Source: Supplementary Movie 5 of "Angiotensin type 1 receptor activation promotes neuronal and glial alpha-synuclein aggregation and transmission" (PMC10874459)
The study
The authors use cell lines and a mouse model of Parkinson's disease to test whether angiotensin II, acting through its type 1 receptor, affects α-synuclein aggregation and its passage between neurons, astrocytes and microglia.

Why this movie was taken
It belongs to the cell-to-cell transfer experiments. C6 rat astroglial cells expressing VN-α-synuclein are co-cultured with N27 rat dopaminergic neuronal cells expressing α-synuclein-VC. The two lines are kept apart by a transwell membrane (400 nm pores), and the C6 cells are the ones filmed. VN and VC are the two halves of the fluorescent protein Venus, each non-fluorescent alone; green would mean that both tagged proteins are together and interacting in the same cell. The grey image appears to be transmitted light (not stated). Single panel. No angiotensin II treatment is mentioned for this movie. Filming is said to cover the whole 72 h co-culture, with each second of video representing 3 h; the frame interval and scale are not given, and no clock is printed.

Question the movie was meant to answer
Does any green Venus signal occur in the C6 cells during co-culture, and if so, when and where?

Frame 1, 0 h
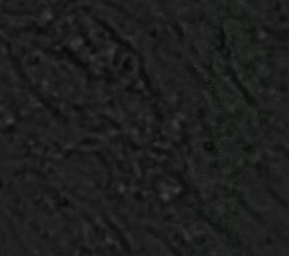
The C6 astroglial cells here carry one half of a two-part reporter: they make α-synuclein fused to VN, and N27 dopaminergic cells across the membrane make α-synuclein fused to VC. Neither half of Venus fluoresces alone, so a C6 cell should light up only if neuronal α-synuclein-VC leaves its cell of origin, crosses the 400 nm pores, enters the astroglial cell and meets VN-α-synuclein closely enough for Venus to refold. In other work, neurons release α-synuclein both free and in extracellular vesicles, and astrocytes take it up readily, largely by endocytosis. The pores would pass protein and small vesicles but block cell bodies, so direct neuron–glia contact is unlikely to explain a signal. Because Venus needs time to mature, and reassembly is generally close to irreversible, signal would lag behind arrival and record accumulated encounters.

At the start, the C6 cells appear to form a crowded layer, with long, roughly parallel dark edges suggesting elongated, aligned cells and small bright granules probably marking vesicles or thick regions. No cell shows a distinct Venus focus or a filled cytoplasm. A very faint haze along one side ignores cell outlines, so it is more likely background than reconstituted Venus. The astroglia therefore show no convincing α-synuclein pairing yet.

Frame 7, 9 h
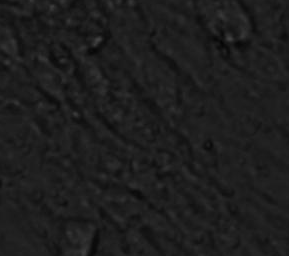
The C6 astroglia are actively moving and changing shape, but still show no convincing sign that neuronal α-synuclein-VC has paired with their VN-α-synuclein. Cell edges are redrawn between neighbouring time points, 1.5 h apart, while a small fixed mark stays put, so the cells themselves are moving rather than the field drifting. This probably reflects actin-driven protrusion and turnover of adhesions in a crowded, migratory glioma-derived line. One cell near the lower margin is rounded at 2–3 h and no longer recognisable there by 4 h; another rounded profile appears nearby at 8 h. Mitotic rounding is possible, but no daughter pair is resolved, so detachment or migration fits equally well.

No Venus focus or filled cell body emerges. The faint haze is a straight-edged band spanning the whole field that nearly vanishes at 3 h, returns shifted sideways at 4–6 h and is gone by 8 h. It jumps between places without any cell moving with it, so it is background rather than α-synuclein. Absence of signal this early cannot exclude uptake: internalised α-synuclein-VC held within endosomes, or too scarce, would remain dark.

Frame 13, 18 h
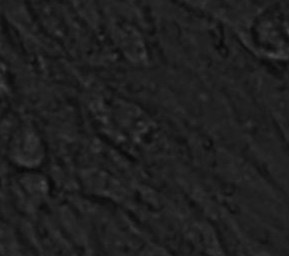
The C6 astroglia stay motile and keep rearranging, and after 18 h none shows convincing Venus reconstitution. Cell bodies and edges shift substantially between neighbouring time points while the fixed marks hold still: an oval cell stands out beside the small ring-shaped mark at 16 h, for example, and is no longer distinct there at 18 h. Not every cell is equally mobile, since a granular cell body near the centre is recognisable from 15 to 18 h. Its granules are probably vesicles or lipid droplets, but they are transmitted-light contrast and do not indicate α-synuclein uptake.

By 18 h two blunt, rounded cells abut at one side, and another rounded cell lies near the upper margin. The pair could be recent daughters, but no division is seen, so two cells meeting is equally possible.

The faint haze returns at 12 h along the same edge and is gone by 14 h. Reassembled Venus should persist and travel with its cell, so this again points to background. Neuronal release, passage, uptake or endosomal escape could each still be limiting.

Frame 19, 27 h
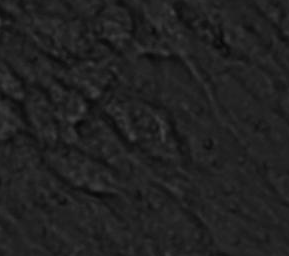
The C6 astroglia continue to round, spread and migrate, and by 27 h no cell holds a lasting Venus signal. The first candidate worth following is a very faint patch at 26 h, on the margin of the granular central cell. Unlike the earlier edge haze it lies against a cell body, where α-synuclein-VC that had been taken up could meet VN-α-synuclein. It is not evident at 27 h, although reassembled Venus should persist. A weak focus moving out of focus is possible, but noise or compression fits as well, so transfer is not established.

The central cell remains recognisable throughout, with its outline clearest at 22–26 h, whereas its neighbours turn over quickly. The abutting pair from 18 h is gone from its place by 20 h. Two rounded cells lie beside the central cell at 24 h and are no longer distinct by 26 h, probably through respreading or migration; no division is resolved. At 27 h a long, thin curved edge runs past the central cell, probably a neighbour's process or spreading margin.

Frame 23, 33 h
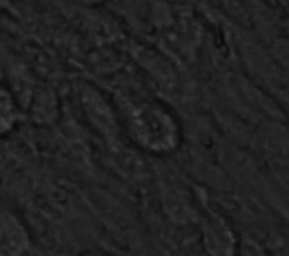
The central C6 cell shifts from spread to compact, while no astroglial cell gains a convincing Venus signal. At 28 h its long, granular body is bordered by a straight edge that continues as a thin process. At 30 h it is flatter and its outline is hard to follow. By 32 h it has drawn in to an oval, and by 33 h a sharp, dark rim surrounds a shorter, thicker body. The persistent granules suggest it is the same cell. Loss of adhesions with actomyosin contraction would explain this retraction. Rounding before division is possible, but no chromosome plate or furrow is visible, and stress would look similar.

The faint patch at this cell's margin at 26 h has not returned, even though the cell has thickened, which should concentrate any Venus present; noise now seems the likelier explanation. Neighbours keep moving: a tapered cell appears beyond the central cell by 33 h, probably by migration. Any α-synuclein transfer so far remains below what this movie detects.

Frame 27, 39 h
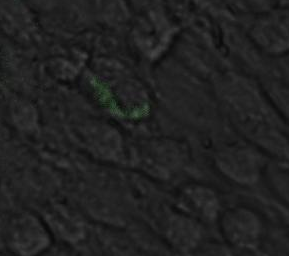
The central C6 cell now gives the first convincing sign that neuronal α-synuclein-VC has reached an astroglial cell and paired with its VN-α-synuclein. A faint spot appears in its granular body at 34 h, is lost at 36 h, and reappears on the same flank at 38 h; by 39 h Venus forms a bright crescent along that flank and around the granule-rich end, more than ten times the visible signal of 38 h. It skirts a dark oval that is probably the nucleus, suggesting cytoplasmic α-synuclein, perhaps around endosomes or lysosomes.

The jump within 1.5 h probably reflects slow accumulation crossing the detection threshold, helped by video compression that erases weak colour; escape from endosomes could contribute. Fixed marks on the substrate keep similar contrast across the jump, so a large focus change is less likely. Autofluorescence from a stressed cell is not excluded. The 26 h patch, which I leaned towards calling noise, may have been an early trace.

Several neighbours draw in to ovals between 36 and 39 h, so the layer begins to round up as Venus appears; whether the two are linked is unknown. They stay dark, so uptake or VN expression probably varies between cells. The central cell has not visibly divided.

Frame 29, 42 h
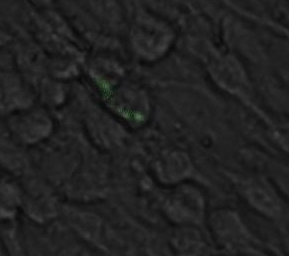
The central C6 cell keeps its Venus signal, which strengthens the case that neuronal α-synuclein-VC has entered it and paired with VN-α-synuclein. The signal stays on the same flank for three hours, as expected of nearly irreversible Venus reassembly. The background haze behaves differently: it shows only faintly at 39 h, at the opposite edge of the field from before, and is gone by 40 h. Persistence alone does not exclude autofluorescence.

The signal does not build up. It is strongest at 39 h, falls to about half by 40 h and recovers to about two-thirds by 42 h, so no continuing delivery of α-synuclein is shown. The crescent thins in its middle by 40 h, and by 42 h two regions stand out, one along the upper flank and one at the cell's lower end, with a weak bridge between them. The presumed nucleus stays dark. α-Synuclein may be gathering in endolysosomes or small assemblies, but the nucleus may simply be squeezing the cytoplasm thin between two thicker pockets.

The astroglia go on rounding and gain stronger outlines between 39 and 42 h: one above the central cell is round by 40 h, and a bipolar cell with a long trailing process is distinct by 42 h. All neighbours remain dark, so detectable transfer is confined to one cell.

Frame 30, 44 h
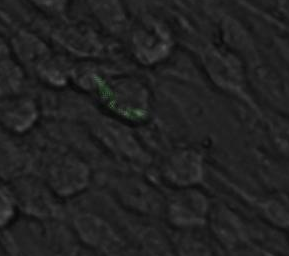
The central C6 cell keeps its reconstituted Venus at about the 42 h level, now seen as one curved band from its tapered upper end, along its flank and around its lower end. The bridge between the two pockets is brighter than at 42 h but still much weaker than either, and coarse colour compression makes so small a change unreliable. It weakens my suggestion that α-synuclein had gathered into two separate assemblies; cytoplasm thinned beside the nucleus explains the dip more simply. The fine grid within the signal is also compression, so it does not show puncta.

The pale oval beside the band, presumably the nucleus, remains dark. In HEK cells making both halves, paired α-synuclein–Venus is usually diffuse through cytoplasm and nucleus (PMC12635182), whereas in a human glial line it is diffuse through the cytoplasm (PMC13642413). The dark nucleus alone is therefore not decisive, but a one-sided band is less expected of freely diffusing protein and may mean that it is held on vesicles or in oligomers, or that most cytoplasm lies on that side.

Neighbours round up and move, but stay dark.

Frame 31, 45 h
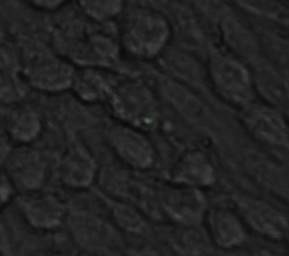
The central C6 cell loses most of its visible Venus signal, more than four-fifths, within 1.5 h, leaving one compact bright focus at its lower end and a faint trace on the upper flank. The cell itself remains, with its rounded, presumably nuclear region intact and a row of granules where the band lay, so it has neither died nor left. Wholesale breakdown of α-synuclein–Venus is unlikely this quickly, because the reassembled protein is stable. Fixed marks on the substrate lose contrast over the same interval, so the focal plane has probably moved, which could account for much of the loss.

Acidification could contribute, since Venus dims at lysosomal pH. Video compression also erases weak colour, so a moderate dimming could look like near-disappearance. The surviving focus may be the densest α-synuclein deposit, perhaps an endolysosome or small assembly, or simply the part still in focus. My earlier readings of redistribution therefore deserve less weight. Neighbours remain dark.

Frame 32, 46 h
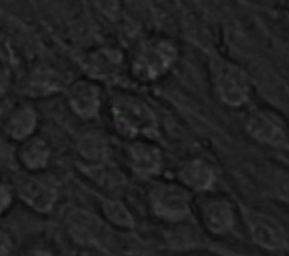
The central C6 cell is down to one faint Venus patch on its upper flank: the compact focus at its lower end, the brightest point at 45 h, is no longer visible. The patch has kept its place on the flank as the cell body shifted, so it still looks like signal carried by this cell. The lower end still holds coarse granules in transmitted light, but none now carries visible Venus. At this strength coarse colour compression sets the patch's size and erases anything weaker, so the dark granules cannot be taken to lack α-synuclein.

This weakens my 45 h suggestion that the focus was the densest, longest-lasting deposit. A small vesicle carrying paired α-synuclein could have moved out of focus. Lysosomal dimming or release is possible too, but neither is shown. The cell remains intact, so its death does not explain the loss.

The neighbours move and reshape markedly, including a large rounded cell that shifts closer and becomes more granular, yet all stay dark.

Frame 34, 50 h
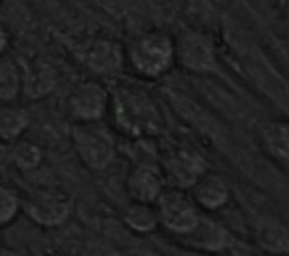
The central C6 cell holds on to its remaining Venus signal, so the loss seen at 45–46 h has not continued to extinction. A similarly faint patch marks the same upper flank at 46, 48 and 50 h. This persistence suits stable α-synuclein–Venus, perhaps in a cluster of vesicles or a small assembly. The patch is too weak for its outline to mean anything, because colour compression sets its size, so neither tightening nor spreading of α-synuclein can be read from it. No Venus is visible at the lower end, where coarse granules remain sharp, but signal below the coding limit could persist there; focus, redistribution and lysosomal dimming all stay possible.

The neighbours migrate and repack. Several rounded cells draw together below the central cell, and one probably moves past the fixed dark mark to settle beside the large granular cell. No division is resolved. All stay dark, so crowding around the positive cell has not brought detectable spread of α-synuclein–Venus to them.

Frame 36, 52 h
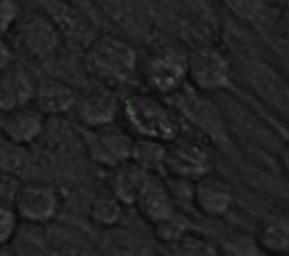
The central C6 cell shows Venus again more strongly on its upper flank, so its paired α-synuclein had not gone for good. The focus seen at 50 h is undetectable at 51 h, although the cell's granular flank is still clear, and by 52 h the signal returns in the same part of the cell as a brighter, short band. Loss and resynthesis that fast is unlikely. A change in focus or thickness, or compression of a weak signal, is likelier, and the cell has drawn into a compact oval by 52 h, which could thicken the flank. This makes breakdown or release a weaker explanation for the 45–46 h dimming. Fresh pairing could add signal, but brightness this unstable cannot show it.

The coarse granules at the lower end remain dark for Venus, so α-synuclein still seems unevenly held, perhaps on vesicles at one side of the presumed nucleus. Neighbours repack quickly, and one beyond the large granular cell rounds up, but all stay dark.

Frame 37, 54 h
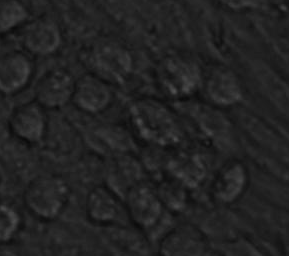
The central C6 cell has no detectable Venus at 54 h, but this does not yet show that its paired α-synuclein has been degraded or released. The same flank went dark at 51 h and recovered within 1.5 h, so its signal is hovering near the detection limit, below which video compression leaves no colour at all. The cell is intact, with coarse granules lining the flank that was lit at 52 h, so neither death nor departure explains the loss. Fixed marks on the substrate look slightly crisper than at 52 h, so the focal plane may have moved toward the cell's base and away from a fluorescent pocket at another depth. The cell's rim is softer than at 52 h, so it may also have flattened and thinned the signal; lysosomal dimming or turnover is also possible. A lasting absence would favour real loss.

The neighbours keep migrating and rounding: several on one side become sharply rimmed, and a cell beyond the lower granular neighbour becomes a tilted oval. None gains Venus, so there is no evidence that the lost signal passed to them.

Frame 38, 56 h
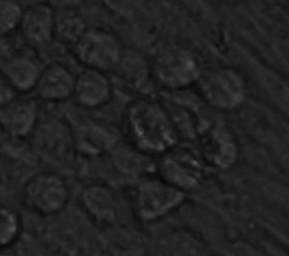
The central C6 cell shows Venus again, faintly and on the same flank, so its paired α-synuclein was not lost at 54 h but had fallen below detection. The cell has also drawn into a thicker oval with a sharp dark rim. Signal accompanied a compact shape at 52 h, faded as the rim softened at 54 h and now returns with rounding, so contraction may stack more fluorescent cytoplasm in the light path. Fixed substrate marks also blur again, so a shift of the focal plane up into the cell fits equally well, and new pairing cannot be excluded.

The signal is as weak as at 46 and 50 h, at the limit where compression sets its outline. It lies on the granular flank, but how much of that flank or of the dark granules at the lower end also holds α-synuclein–Venus cannot be judged.

The neighbours repack quickly: the tilted oval cell is gone from its place and a similar one lies nearer the central cell, probably after migrating. A narrow cell now abuts the positive one, yet no neighbour shows Venus.

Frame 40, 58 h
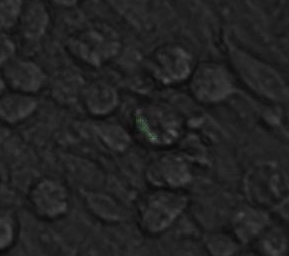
The central C6 cell regains a strong Venus band along the same flank by 58 h, its longest and brightest since 44 h, after showing none at 57 h. Lasting loss of its α-synuclein–Venus is therefore unlikely. Venus maturation is probably too slow for fresh pairing to explain the whole jump, so an existing pool has more likely come back into view.

My 56 h idea that rounding brightens the signal now looks wrong: the cell is round and sharply rimmed at 57 h yet dark, and bright at 58 h when part of its rim has softened. A change in focal depth, as suspected at 45 h, fits better: from 52 to 58 h Venus disappears in the two frames where fixed substrate marks are crisper and returns when they blur, as if the pool lies above the cell's base. Vesicle movement, recovery from acidic dimming or compression could add to it. The band follows a flank that was granular at 57 h, but no Venus is seen over granules at the opposite lower side.

One neighbour extends a tapered process and a spindle-shaped cell becomes distinct beyond it, yet all neighbours stay dark.

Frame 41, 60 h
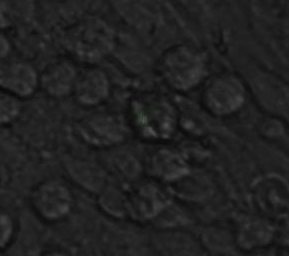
The central C6 cell still carries Venus at 60 h, but the long band of 58 h has shrunk to a faint, short patch midway along the same flank, with less than half the visible signal. Stable α-synuclein–Venus is unlikely to be mostly degraded in 1.5 h, and this pool has dimmed and recovered before. Neither the cell's rim nor its neighbours' outlines become clearly sharper, and the fixed substrate marks regain only a little contrast, so a focus shift remains possible but is not shown here; vesicle movement, lysosomal dimming or the detection limit could contribute. The lower end holds bright coarse granules without visible Venus, although faint signal there could go unrecorded.

The neighbour with a tapered process at 58 h appears to have withdrawn it and become round, probably by releasing adhesions; no division is resolved. All neighbours stay dark, so detectable transfer remains confined to one cell.

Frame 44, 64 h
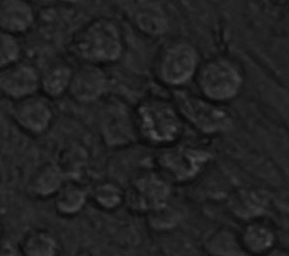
The central C6 cell briefly reveals a wider α-synuclein–Venus pool before its signal falls below detection again. At 62 h Venus runs down the familiar flank to the lower end and also marks the opposite lower side; at 63 h only a faint flank patch remains, and by 64 h none is visible. Venus now overlaps the lower granules that had looked dark, fitting α-synuclein in or around endolysosomes, although granule autofluorescence also becomes harder to dismiss. The granules form a clear arc at 64 h in an intact cell, so cell death or loss of the compartment does not explain the darkness. Focus, acidic dimming or the detection limit could.

Among the dark neighbours, a large round cell at 62 h is replaced by two smaller cells at 63 h, which stay side by side and rounded at 64 h. Each is about three-quarters of its predecessor's diameter, close to what halving a round cell's volume would give, so division is likely, although no furrow is seen and a cell moving in remains possible.

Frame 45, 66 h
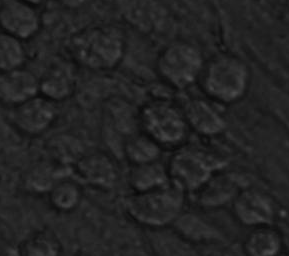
The central C6 cell remains below Venus detection at 66 h, as at 64 h, while staying intact and rounded. Its granules, a bright arc at 64 h, now look dimmer and are spread more like a ring around a darker centre, probably through organelle movement around the nucleus or slight cell rotation, though focus could contribute. The granular compartment has therefore not been expelled, and the darkness alone does not show that α-synuclein–Venus has been degraded. The pool has recovered from dark spells before, but a longer absence would make lysosomal turnover or lasting dimming more plausible.

The surrounding astroglia repack quickly: two small cells and a broad, dome-shaped one now lie below the central cell, where a granular cell was prominent at 64 h. Migration and respreading probably explain this; division is possible, but no furrow is resolved. Even the new close neighbours show no Venus, so there is no evidence that the missing signal passed to them.

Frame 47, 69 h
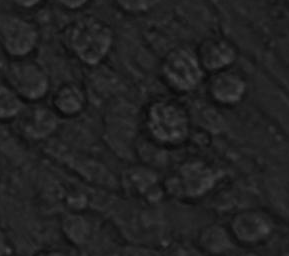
The central C6 cell still holds its α-synuclein–Venus pool, because signal returns at 68 h as a faint patch on the familiar upper flank before falling below detection again at 69 h. Recovery after the dark readings at 64 and 66 h weakens the idea of lasting lysosomal loss. The cell's rim is softer near the patch at 68 h, then sharp and round at 69 h with granules spread through an intact body. Fixed substrate marks look alike at 68 and 69 h, so a change in focus is not shown this time; cell shape, vesicle movement, acidic dimming or the detection limit could each hide the pool.

Beyond it, the large round neighbour of 66 h is replaced by 68 h by two smaller, abutting cells flanking its former position, which remain paired at 69 h. Each has about four-fifths of the large cell's diameter, as expected if two daughters share its volume, so this is very probably a division, though no furrow is captured. Neither shows Venus, nor do the other neighbours.

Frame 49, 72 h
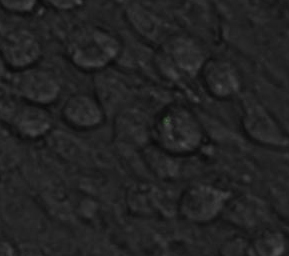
The central C6 cell ends the co-culture still carrying α-synuclein–Venus: undetectable at 70 h, it returns by 72 h as a small focus on the familiar upper flank. The cell is large, round and sharply rimmed while lit, as it also was when dark at 57 and 69 h, so rim sharpness is a poor guide to visibility. Depth changes remain possible, as do vesicle movement and acidic dimming. Granules line this flank at 70 h and the lower end at 72 h without visible Venus, but weak signal there would not be recorded, so granule autofluorescence is not ruled out.

The two abutting neighbours, probably sisters, begin to part by 70 h; by 72 h one round cell and a more distant tapered one may be the same pair, separating and respreading.

Neighbours remain dark. Overall, this field supports neuron-to-astroglia transfer in one cell, convincing from 39 h and intermittent thereafter. Visible signal is strongest when it first fills the crescent and never exceeds about a quarter of that level after 45 h, so there is no steady accumulation; autofluorescence cannot be excluded without a control.

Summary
C6 astroglia make VN-α-synuclein, and N27 neurons across a 400 nm membrane make α-synuclein-VC. Venus should refold only if neuronal protein is released, crosses the pores, enters a C6 cell and meets its partner. For most of the first 33 h the astroglia move, round and respread without convincing signal; a straight-edged background haze shifts from place to place independently of cells, and a faint patch on the central cell at 26 h is uncertain. That cell shows faint spots at 34 and 38 h, then, within 1.5 h, a bright crescent around a dark, presumably nuclear region at 39 h. This is the strongest signal of the movie. It holds at about half to two-thirds of that level to 44 h, loses more than four-fifths of the remainder by 45 h, and afterwards comes and goes: faint at 46–50 h, none at 51, 54 and 57 h, stronger at 52 and 58 h, a wider pattern at 62 h, none at 64 and 66 h, a faint patch at 68 h, none at 69–70 h and a small focus at 72 h. Reassembled Venus is stable, so repeated loss and resynthesis is unlikely. Changing depth, vesicle movement or acidic dimming probably contribute, and video compression removes weak colour completely, so a modest dimming looks like disappearance. Neighbours stay dark throughout, while the layer rounds up from about 36 h and two neighbours probably divide, between 62 and 63 h and between 66 and 68 h.

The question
Yes, with caution: signal consistent with reconstituted Venus occurs in one C6 cell of this field. It is convincing from 39 h, with possible traces at 26, 34 and 38 h, and recurs intermittently to 72 h. It lies along one flank and sometimes around the lower end, apparently in the cytoplasm beside a dark nucleus. The clearest frames are 39–44, 58 and 62 h; 0 h shows the dark starting state, and 72 h the last focus. The movie answers partly. It shows when and where, but one cell gives no frequency, autofluorescence is not excluded without a control lacking VC, and the release and uptake routes are not seen.

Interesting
First, only one astroglial cell becomes positive among crowded neighbours. Uptake, endosomal escape or VN expression may vary between cells. The pattern is clear here, its cause unknown; VN immunostaining plus labelled α-synuclein uptake, scored across many fields, would separate these.

Second, signal favours one flank, spares the presumed nucleus and flickers. In HEK cells making both halves, paired α-synuclein–Venus usually fills cytoplasm and nucleus (PMC12635182), and in a human glial line it fills the cytoplasm (PMC13642413), so a one-sided band may mean protein held in endolysosomes or small assemblies. From 52 to 58 h Venus vanishes when fixed substrate marks are crisper and returns when they blur, suggesting a pool above the cell's base; later frames do not keep to this pattern. I am moderately sure of the location, but unsure of the compartment. Confocal z-stacks with LAMP1 or LysoTracker, uncompressed, with bafilomycin to raise lysosomal pH, would test it; spectral imaging would check for autofluorescence.

Third, the elongated, flat-looking astroglia at 0 h give way to many rounded, strongly outlined cells, and the change begins at about 36–41 h, just as Venus appears. Substrate marks stay in similar focus at that point, so the rounding is probably real. Crowding, mitosis or stress could explain it, and a link to α-synuclein is only a guess. C6-only cultures with division and viability markers would distinguish these.

